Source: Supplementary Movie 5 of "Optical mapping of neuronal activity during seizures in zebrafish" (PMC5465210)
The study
The authors use wide-field fluorescence imaging of zebrafish larvae to record brain activity and movement during treatment with the convulsant pentylenetetrazole (PTZ), alone or with other drugs.

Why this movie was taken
It demonstrates parallel recording of many larvae. Live, freely moving 4 dpf Tg(elavl3:GCaMP6s) larvae carry a calcium indicator in all neurons (shown in grey, brighter when calcium rises). A black plate has 61 round wells (7 mm wide) in a hexagonal array. Wells: 1-6 control; 7-12 1 mM PTZ; 13-18 15 mM PTZ; 19-24 1 mM PTZ + baclofen; 25-30 15 mM PTZ + baclofen; 31-36 15 mM PTZ + tetrodotoxin; 37 fish water; 38 fish water + kynurenate; 39-43 15 mM PTZ + kynurenate; 44-49 15 mM PTZ + valproate; 50-55 15 mM PTZ after d-tubocurarine; 56-61 15 mM PTZ + tricaine. Wells 37-38 are listed with solution only. No well numbers are visible in the frames seen, so matching wells to treatments is unsure. Filmed at 5 Hz; about 13 min, played at 20x. Time since drug addition is not stated for the movie; no clock or scale bar is visible.

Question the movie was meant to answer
Can fluorescence and swimming be followed together in many larvae, and do they differ between wells?

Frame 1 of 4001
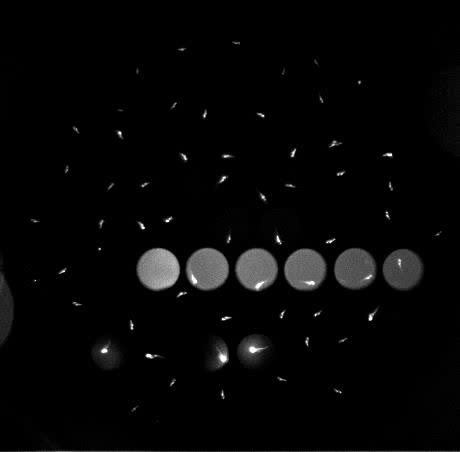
Each well holds one larva whose neurons make GCaMP6s, so whole-animal fluorescence mostly sums calcium entry from firing across brain and spinal cord; the brightest part of each larva is the head, with the cord trailing as a fainter line. Normally GABA inhibition keeps this excitation in check, and motor commands reach muscle through acetylcholine. PTZ blocks GABA-A receptors, so firing can synchronise into seizures. The other drugs test which steps matter: sodium channels (tetrodotoxin, tricaine), glutamate receptors (kynurenate), GABA-B inhibition (baclofen), and the neuromuscular junction (d-tubocurarine), which should separate brain activity from swimming.

Larvae already differ. Three in the second row below the glowing wells are bright enough to light the surrounding fluid, which means much calcium-bound indicator. If wells are numbered row by row, these are probably curarised PTZ larvae; their brains could be discharging without movement, but one frame cannot tell that from calcium that is simply high. Many larvae toward the top are dim, which would fit controls, though uneven illumination could contribute.

The six glowing wells probably contain kynurenate, whose solution itself seems to fluoresce: one has no visible larva, matching well 38, and five do. That glow is not neuronal activity. One frame cannot show swimming or whether bright signals are transient.

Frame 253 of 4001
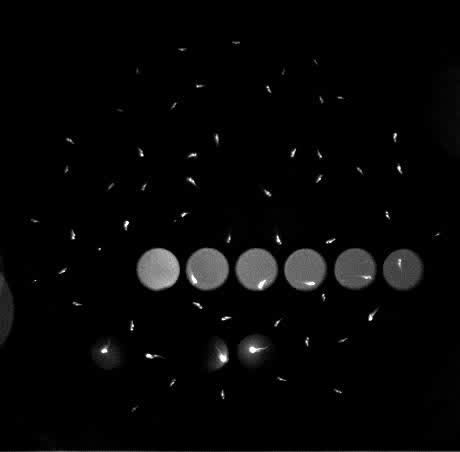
Swimming now splits the larvae into groups over about 50 s, and the split follows the drugs if wells are numbered row by row in a 5-6-7-8-9-8-7-6-5 array. The six glowing wells then fall exactly on 38-43. All five curare/PTZ larvae in one row, a sixth in the row above, all six tetrodotoxin/PTZ larvae and all six tricaine larvae hold position, as expected when the neuromuscular junction or sodium channels are blocked. Controls barely move. Most 15 mM PTZ larvae and several on 1 mM PTZ, with or without baclofen, relocate; one presumed PTZ-baclofen larva streaks across its well within one exposure, dimmed by spreading its light rather than by falling calcium. Two valproate larvae clearly move.

The three brightest, presumably curarised, larvae stay uniformly bright and still. GCaMP6s normally fades within seconds, so their calcium is probably sustained or repeatedly renewed; failing tissue could do the same. The other three curarised larvae are less bright, so curare alone does not explain the glow.

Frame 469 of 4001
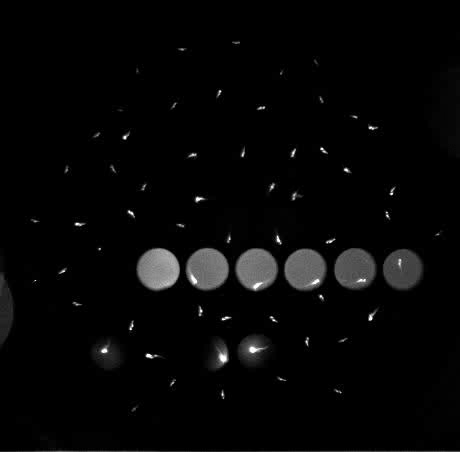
PTZ-treated larvae move in episodes separated by stillness, as expected if circuits released from GABA-A inhibition fire in bursts and then fall quiet. Ordinary swim bouts are also intermittent, so movement alone does not prove seizure. Over these 43 s or so, several presumed 1 mM PTZ and PTZ-baclofen larvae wait in place, shift to a new spot, then stop again. At this dose and time, baclofen clearly does not abolish movement. One presumed baclofen larva ends in a smeared, bent posture, probably caught mid-bout.

Four of six presumed 15 mM PTZ larvae relocate, while two stay put. These two could be between bouts or in the immobile phase known to follow strong PTZ convulsions.

Kynurenate and valproate larvae mostly stay or make small turns, so they retain some motor output. Tetrodotoxin and tricaine larvae remain still. The three brightest curarised larvae keep their glow throughout, favouring sustained calcium elevation over one fading discharge, though failing tissue remains possible.

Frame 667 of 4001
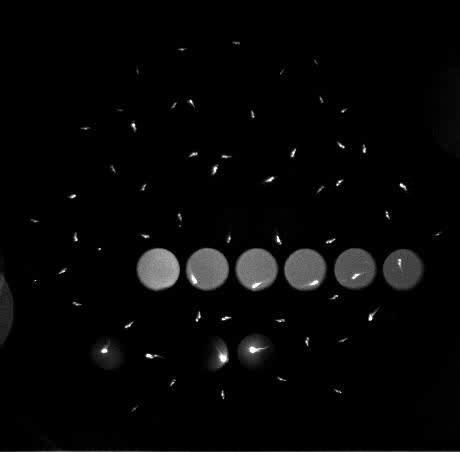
Motor drive in the PTZ larvae keeps coming in bouts over these 40 s, but with different rhythms. In the row of presumed 15 mM PTZ larvae, two near the middle take up a new position or posture at nearly every look, so their circuits are repeatedly driving muscle. Two others never shift, and body position alone cannot tell silence from activity that fails to produce swimming.

The presumed baclofen larva caught mid-bout last time has crossed its well and then lies motionless for about 30 s, relatively dim. This fits a quiet period after a discharge, though a simple rest would look similar. A row-mate waits nearly the whole interval before moving. Five of six presumed 15 mM PTZ-baclofen larvae also move or turn. GABA-B receptors act slowly, so activating them probably cannot replace the fast GABA-A inhibition that PTZ removes.

Four valproate larvae and one kynurenate larva turn or shift modestly. Tetrodotoxin, tricaine and curarised larvae stay still, and the glow of the three brightest is unchanged, with no discrete flash resolved.

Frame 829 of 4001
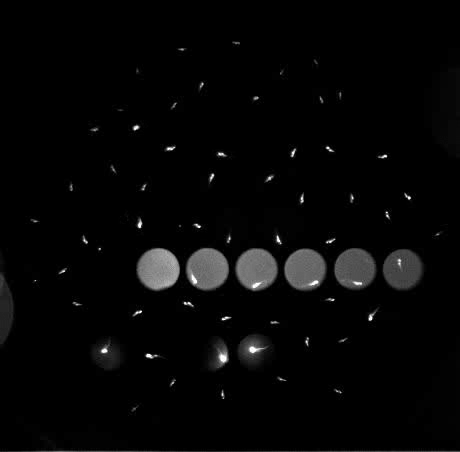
Several PTZ larvae now break long pauses, showing that their stillness was waiting rather than lost motor output. The longest is in the presumed 15 mM PTZ row: a larva still for over 100 s shifts, then crosses about half its well while its calcium signal nearly doubles and begins to fade. The larva at the end of that row holds position for about 16 s, then crosses its well and stops again. Two in the row keep shifting at every look and one never moves.

A presumed 15 mM PTZ-baclofen larva just above the glowing wells gives the clearest cycle: its body bends sharply, it lies still and dims by half over about 20 s, then reappears elsewhere, much brighter. Burst firing, calcium clearance and renewed firing would produce this, though a change in body roll or depth could also alter brightness. A presumed 1 mM PTZ-baclofen larva likewise stays dim and still for about 27 s, then moves and brightens.

One kynurenate larva repositions repeatedly, so its glutamate block is not complete enough to prevent swimming; four valproate larvae also move. Controls and the tetrodotoxin, tricaine and curarised larvae stay put, and the three brightest keep their glow.

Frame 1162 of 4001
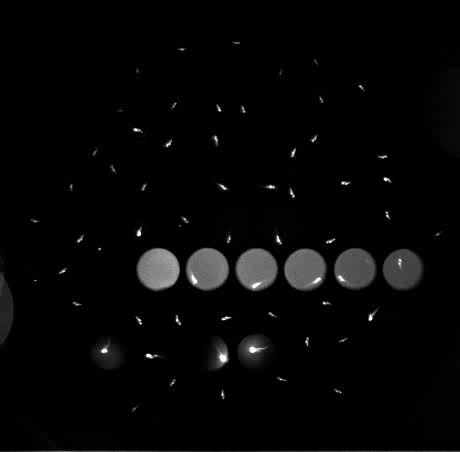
The nervous systems of the PTZ larvae keep cycling between drive and quiet, and this interval better supports calcium clearance as the source of some of the dimming. One presumed 15 mM PTZ-baclofen larva above the glowing wells stays faint, then brightens as it turns and relocates. It then dims while holding the same position and pose, which makes body roll or depth a less likely cause. Its neighbour stays still and dim for at least 11 s, then brightens in a new spot, so the two are not synchronised. A presumed 1 mM PTZ-baclofen larva waits dimly for over 30 s, appears as a faint streak mid-swim, then reappears bright.

Among presumed 15 mM PTZ larvae, three travel repeatedly, one turns in place and two hold position. Four of six presumed 1 mM PTZ larvae also relocate, so travel alone does not separate the doses. One kynurenate larva crosses its well and four valproate larvae shift. Controls and the tetrodotoxin, tricaine and curarised larvae remain essentially still, with the three brightest curarised larvae unchanged.

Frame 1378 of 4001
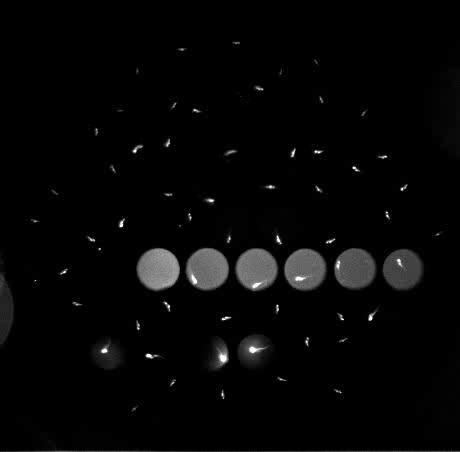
In PTZ larvae, renewed motor drive and neuronal calcium now rise together, then calcium falls once swimming stops. The clearest case is a presumed 1 mM PTZ-baclofen larva: it waits, brightens as it moves to a new spot, then fades over roughly 20 s without changing position or pose. A presumed 15 mM PTZ-baclofen larva just above the glowing wells also brightens as it relocates, then settles and fades. Fading in a fixed pose favours calcium clearance over body roll. In other paralysed larvae with GCaMP6s in neuronal nuclei, PTZ discharges decayed with a median of 15 s against 3 s for ordinary transients (PMC9139036), so firing here probably tapers off rather than stopping at once.

Three presumed 15 mM PTZ larvae keep travelling, two of them ending bent, probably mid-bout; the other three barely move. One kynurenate larva leaves the well edge after a long wait. Four valproate larvae also move, one caught as a faint curved streak, so neither drug abolishes swimming here. Controls and the tricaine and curarised larvae remain still. One tetrodotoxin larva shifts slightly without swimming and brightens by about a third over some 5 s, then slowly dims; a body roll or some remaining activity could do this. The three brightest keep their glow.

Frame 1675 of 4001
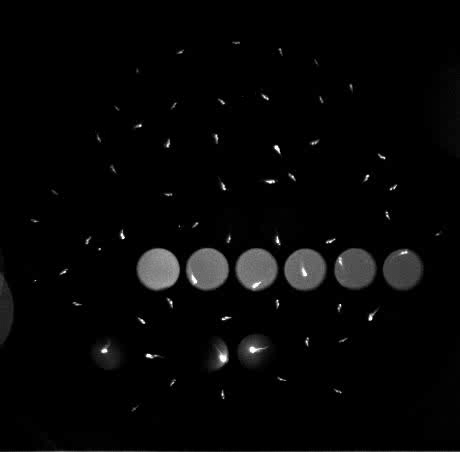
Normal motor circuits now become visible too: three presumed controls move within about 10 s of one another. One waits about 30 s, then crosses some 4 mm of its well; the other two only turn and shift by about half a millimetre. The timing could be coincidence or a shared disturbance. The traveller stays about three times brighter for the 20 s or so that follow, longer than an ordinary transient, so its new place or pose probably adds to the change. Swimming itself recruits hindbrain and spinal neurons, so brightening with movement is not by itself evidence of seizure. What better marks the PTZ larvae is how often they are driven to move: two presumed 15 mM larvae change place or posture at nearly every look over this minute.

A row-mate that had not moved since the movie began, about 330 s, now turns around, shifts and brightens by about half, so its long quiet was not lost motor output. A presumed 15 mM PTZ-baclofen larva above the glowing wells brightens in a new pose, stays dim and fixed for about 20–30 s, then brightens as it moves again. This fits repeated firing and calcium clearance.

One kynurenate larva repositions almost continually, and a second glides slowly to the well wall and turns along it. Tetrodotoxin, tricaine and curarised larvae do not swim, with the three brightest unchanged.

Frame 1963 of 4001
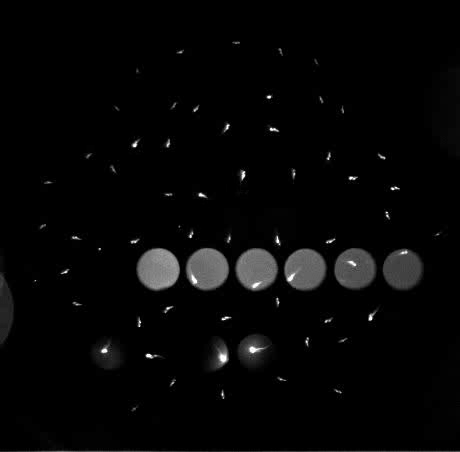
Two long-silent PTZ larvae have now joined the active ones, so seizure-prone circuits are being recruited one animal at a time. In the presumed 15 mM PTZ row, four of six larvae change place or posture often over about 58 s; the newcomer is the larva that first moved at the end of the last interval, while those already active keep much the same pace. Two row-mates remain still. All six presumed controls are also still, so their earlier movement was occasional. In the presumed 15 mM PTZ-baclofen group, a larva motionless for some 370 s makes its first bout, bends, and settles with nearly twice its resting signal, which then fades in a fixed pose over about 10 s.

Calcium and movement couple clearly in one presumed 1 mM PTZ-baclofen larva. It settles bright, fades in a fixed pose, stays there for about 50 s in all, then brightens and blurs in a new bout. All six presumed 15 mM PTZ-baclofen larvae move, each on its own schedule, so GABA-B activation still does not abolish motor drive.

One kynurenate larva follows its wall and a second leaves its corner, while three valproate larvae turn or shift. Tetrodotoxin, tricaine and curarised larvae show no swimming, and the three brightest keep their glow.

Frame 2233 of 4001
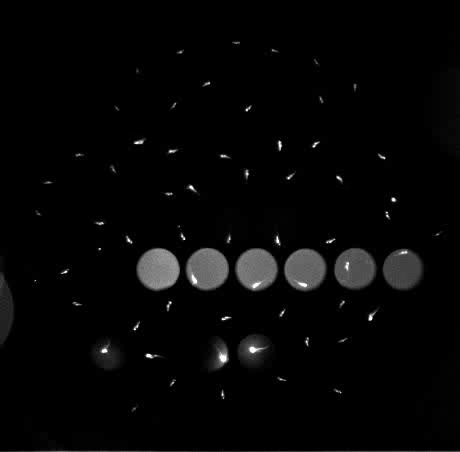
Motor circuits in the presumed 15 mM PTZ row still fire often. Over about 54 s, three larvae change place or posture at almost every look, including the one recruited most recently, while a fourth spends about 20 s edging only a millimetre or so in much the same pose before turning sharply and travelling. A larva still last time begins to shift and then relocates, so only one of six stays put. Their neighbour at the row's end, presumably on 1 mM PTZ, also moves at every look, so frequent bouts are not unique to the high dose.

In the presumed 15 mM PTZ-baclofen group, one larva is smeared mid-bout, lies dim in a fixed pose for about 18 s, then brightens as it turns. Another, still for over a minute, crosses its well, arrives more than twice as bright and fades in place. Both fit firing followed by calcium clearance.

One control makes a single bout. Two kynurenate and four valproate larvae move. Tetrodotoxin, tricaine and curarised larvae remain still, and the three brightest are unchanged.

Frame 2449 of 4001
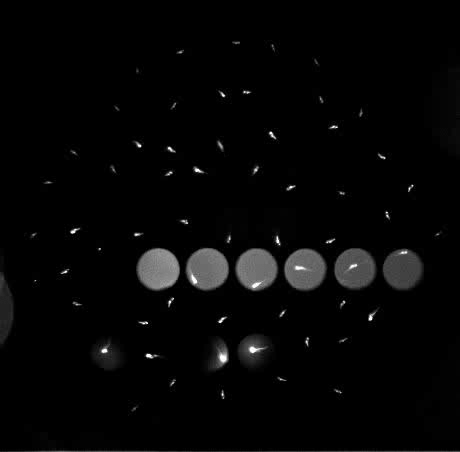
A difference in rhythm now suggests what baclofen may be doing. Over about 43 s, four presumed 15 mM PTZ larvae change place or posture at nearly every look, and a fifth waits almost 30 s before turning. All six presumed 15 mM PTZ-baclofen larvae also move, but several first hold position for roughly 20–30 s. GABA-B receptors damp transmitter release and hyperpolarise neurons, so they might lengthen the quiet between bouts without preventing them; six larvae per group make this only suggestive.

In the 1 mM PTZ-baclofen group, one larva fades in a fixed pose for about 14 s, then brightens as it moves. Its row-mate waits some 36–43 s before relocating much brighter. Both again fit calcium clearing and then renewed firing.

Two presumed 1 mM PTZ larvae move almost continually. One control makes a single bout. Two kynurenate larvae and three valproate larvae shift or turn, while tetrodotoxin, tricaine and curarised larvae stay still and the three brightest keep their glow.

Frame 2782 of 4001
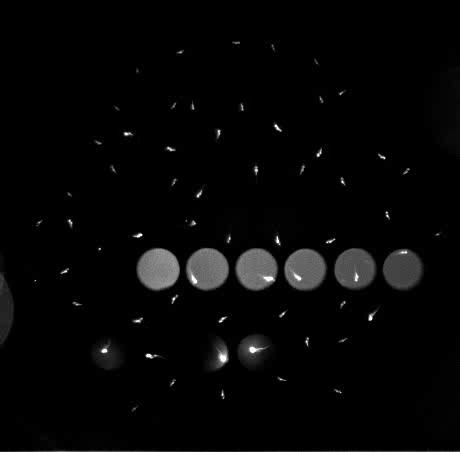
Motor circuits on PTZ plus baclofen fire in separate bouts rather than continually, which still fits baclofen lengthening the quiet between them. Over about 67 s, all six presumed 15 mM PTZ-baclofen larvae swim in short clusters, and each also holds place for some 14–42 s. In several of them the calcium signal jumps with each cluster and fades before the next. In the plain 15 mM row the spread is wider: the two busiest larvae move more than twice as often as any on baclofen, two others travel repeatedly, one caught in a sharp dim curl that is probably a mid-bout bend, and two never move. Steadier rhythm rather than less movement is what separates the groups, and six larvae each make this only suggestive.

In the 1 mM PTZ-baclofen group, one larva turns early, then dims and keeps that pose for roughly 50 s, consistent with calcium clearing and firing staying low. A presumed 1 mM PTZ larva breaks a wait of nearly 30 s as a faint streak, then settles brighter elsewhere.

Three kynurenate larvae reposition, one for the first time since about 50 s, and two valproate larvae shift or turn. Controls and the tetrodotoxin, tricaine and curarised larvae stay still, with the three brightest unchanged.

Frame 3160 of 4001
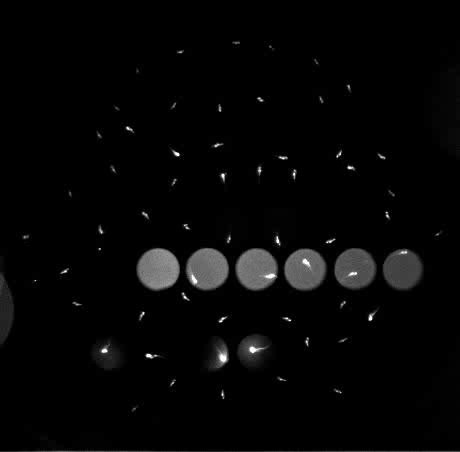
Motor circuits under PTZ can pause for two minutes or more and still restart, so long stillness here does not mean permanent motor failure. One of the two presumed 15 mM PTZ larvae that did not move last time, still for about 145 s, turns, shifts and brightens. A presumed 15 mM PTZ-baclofen larva near the plate edge, still for about 110 s, starts within about a second of it; its signal was low and flat while it waited, so its neurons were probably quiet too. Transmitter depletion or potassium currents may enforce such pauses, though neither is measured.

Calcium clearance is clear in a presumed 1 mM PTZ-baclofen larva: it brightens in a new spot, fades in one pose for about 25 s, then brightens as it moves again. A presumed 15 mM PTZ-baclofen larva likewise settles and fades for nearly 40 s.

Four 15 mM and four 1 mM PTZ larvae otherwise travel, one 1 mM animal blurred mid-swim. Three kynurenate and three valproate larvae move; one control only shifts its posture. Tetrodotoxin, tricaine and curarised larvae stay still, and the three brightest curarised larvae keep their glow.

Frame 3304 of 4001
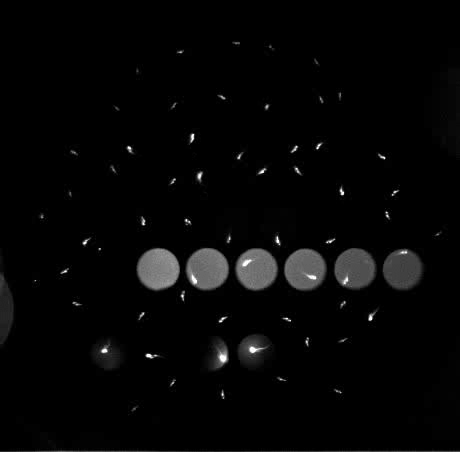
Under PTZ, several long-quiet motor systems restart close together. In the last 5 s or so of this 29 s interval, two presumed 1 mM PTZ-baclofen larvae, one presumed 15 mM PTZ-baclofen larva and one presumed 15 mM PTZ larva move for the first time. One of the 1 mM PTZ-baclofen animals appears bright and broadened, probably mid-bout. Separate wells rule out shared neural circuits, so this is probably chance, though a vibration could trigger hyperexcitable brains together.

Other larvae keep their own schedules. A presumed 15 mM PTZ-baclofen larva stays dim in place for about 10 s, then relocates brighter, while another is caught in a faint smear or bend before taking a new pose. In the 15 mM PTZ row, three larvae move repeatedly, and only one holds position throughout.

Three kynurenate larvae move, but only one valproate larva clearly turns, too brief a change to suggest growing suppression. Controls, tetrodotoxin, tricaine and curarised larvae remain still, with the three brightest unchanged.

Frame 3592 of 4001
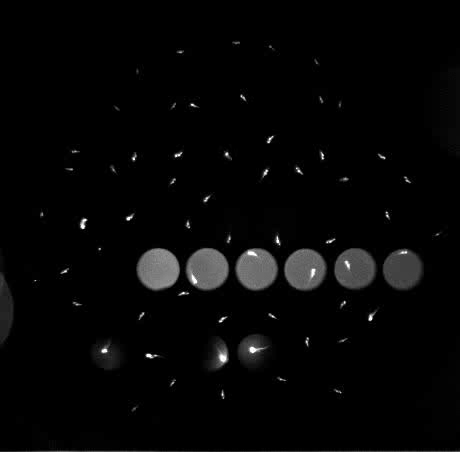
Firing in PTZ larvae can rebound strongly after long quiet, which fits circuits recovering while GABA-A inhibition stays blocked. A presumed 15 mM PTZ-baclofen larva near the plate edge holds place for about 50 s, then sets off, bends repeatedly and becomes about four times brighter within some 6 s. Calcium entry probably surged with that bout, although orientation and motion blur may add to the change. The presumed 1 mM PTZ-baclofen larva that was bright and broad last time shows the reverse: it shifts within about 10 s, appears less bright, then keeps one pose for some 48 s. A row-mate of this larva, motionless for about 175 s, starts moving about halfway through and then keeps swimming, so its pause also ended in a run of bouts.

Five of six presumed 15 mM PTZ larvae relocate repeatedly and one never moves. Several presumed 1 mM PTZ larvae also travel, two of them crossing their wells late.

Three kynurenate larvae reposition; one valproate larva relocates and another turns gradually. Controls, tetrodotoxin, tricaine and curarised larvae remain still, with the three brightest unchanged.

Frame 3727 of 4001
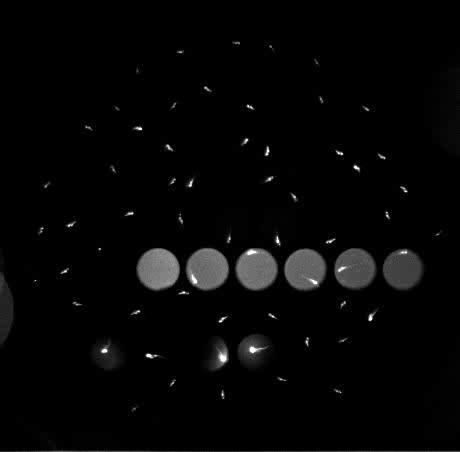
A lone bout in a presumed 1 mM PTZ-baclofen larva shows motor drive and neuronal calcium coupling. It holds position for at least 5 s, becomes a broad, faint crescent as movement spreads its light, then reappears brighter elsewhere. After a further turn it stays bright in place for roughly 10 s, so calcium outlasts the swimming. GCaMP6s decay and tapering firing could both contribute.

The presumed 15 mM PTZ-baclofen larva near the plate edge gives the cleanest fade of the movie so far. It straightens and stops within about 2 s, losing the extra brightness that bending and blur had added, but it is still about 2.6 times as bright as before its bout. It then dims smoothly in one place and nearly one pose for over 25 s, losing half of that excess in about 16 s. Calcium therefore did surge with the bout and is now clearing; similar slow decays were measured for PTZ discharges in paralysed larvae (PMC9139036).

Five of six presumed 15 mM PTZ larvae move again, one at nearly every look; the sixth stays still. Two kynurenate larvae turn after waiting about 13 s, while only one valproate larva clearly turns. Controls, tetrodotoxin, tricaine and curarised larvae remain still, with the three brightest unchanged.

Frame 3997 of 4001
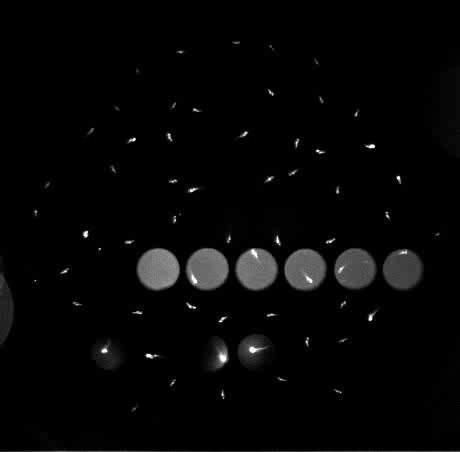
Neural circuits in the PTZ larvae are still restarting at the end, so quiet larvae have not lost motor output. Over 54 s all six presumed 15 mM PTZ larvae relocate. The most striking is the one still last time: apart from one small turn it had stayed in place for about 600 s, and it now swims off as its signal doubles.

Calcium follows the bouts in presumed 15 mM PTZ-baclofen larvae. One near the plate edge settles bright, fades in place for about 27 s, then shifts and flares, though pose may add to the change. Its neighbour waits about 45 s before relocating. Another fades in one pose for about 27 s, consistent with calcium clearance.

Four of six presumed 1 mM PTZ, three kynurenate and three valproate larvae also move. Controls, tetrodotoxin and tricaine larvae stay still. The three brightest curarised larvae keep their glow, so fluorescence can be followed without swimming. None of the six flashes as the swimming PTZ larvae do, so the glow does not look like recurring discharges; continuous firing or failing tissue could both hold calcium high. Movement and fluorescence do differ between wells, but drug assignments are inferred.

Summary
Each larva's GCaMP6s signal mostly sums neuronal calcium entry, while swimming shows whether motor commands reach muscle. PTZ blocks GABA-A inhibition, so circuits can fire in recurrent bursts. Assuming row-by-row numbering, the larvae had separated by about 50 s: many PTZ larvae relocated, with or without baclofen, while tetrodotoxin, tricaine and curarised larvae did not swim. Controls moved only occasionally; three did so within about 10 s near 305 s, one crossing its well. PTZ bouts alternated with pauses of seconds to over six minutes. Silent larvae were recruited late: a 15 mM PTZ larva first moved at about 330 s, a 15 mM PTZ-baclofen larva at about 372 s, and another 15 mM larva swam off at about 768 s after some 600 s in place. Many larvae brightened with a bout, then faded in a fixed pose, which fits calcium entry followed by clearance. This was most regular in the 15 mM PTZ-baclofen group, with transients typically 24–39 s apart. These larvae paused for over 10 s 8–33 times each, against 0–14 without baclofen, where some larvae moved almost continually and others hardly at all. Some kynurenate and valproate larvae kept moving. Three presumed curarised larvae glowed steadily throughout, without flashes.

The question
Partly. The movie clearly shows that fluorescence and position can be followed together in many separate larvae, and that both differ between wells. Comparing frames 1, 829, 1963, 3160 and 3997 shows many PTZ larvae in new places while tetrodotoxin, tricaine and curarised larvae hold position. Fluorescence without swimming is plainest in the three glowing curarised larvae in all five frames. The movie does not establish drug effects on seizures: well identities are inferred, groups are small, bright heads saturate, posture and blur alter brightness, and ordinary swimming also raises calcium. The baclofen rhythm is therefore only suggestive. Fluorescent solution in the presumed kynurenate wells and possibly uneven illumination further prevent direct brightness comparisons between groups.

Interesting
First, three presumed curarised larvae stay intensely bright for about 800 s, while three others are dimmer. None of the six shows a rise above about 5%, whereas swimming PTZ larvae show rises of roughly 40–130%. In another movie of this study a curarised larva's whole-head signal roughly doubles in one discharge and then fades, and in other curarised PTZ larvae such events recurred about twice a minute (PMC9139036). The steady glow therefore does not look like recurring seizures; unbroken firing or calcium overload in failing tissue remain possible. Fast brain imaging with electrical recording, heartbeat checks and a curare-only group would separate these.

Second, PTZ-baclofen larvae repeatedly fade over about 20–40 s in a fixed pose. Paralysed PTZ larvae with nuclear GCaMP6s showed similar slow decays, median 15 s against 3 s for control transients (PMC9139036), so firing may taper after swimming stops, or calcium may clear slowly. I am confident in the fading, less so in the mechanism. Immobilised larvae imaged with simultaneous electrical recording and a faster indicator would test this.

Third, presumed kynurenate larvae differ: one keeps the same place and pose throughout, while others repeatedly reposition. Incomplete glutamate block, uneven drug uptake or poor health could explain this. The difference is clear, but its cause is unknown. Dose series, touch responses and measured tissue drug levels would help.

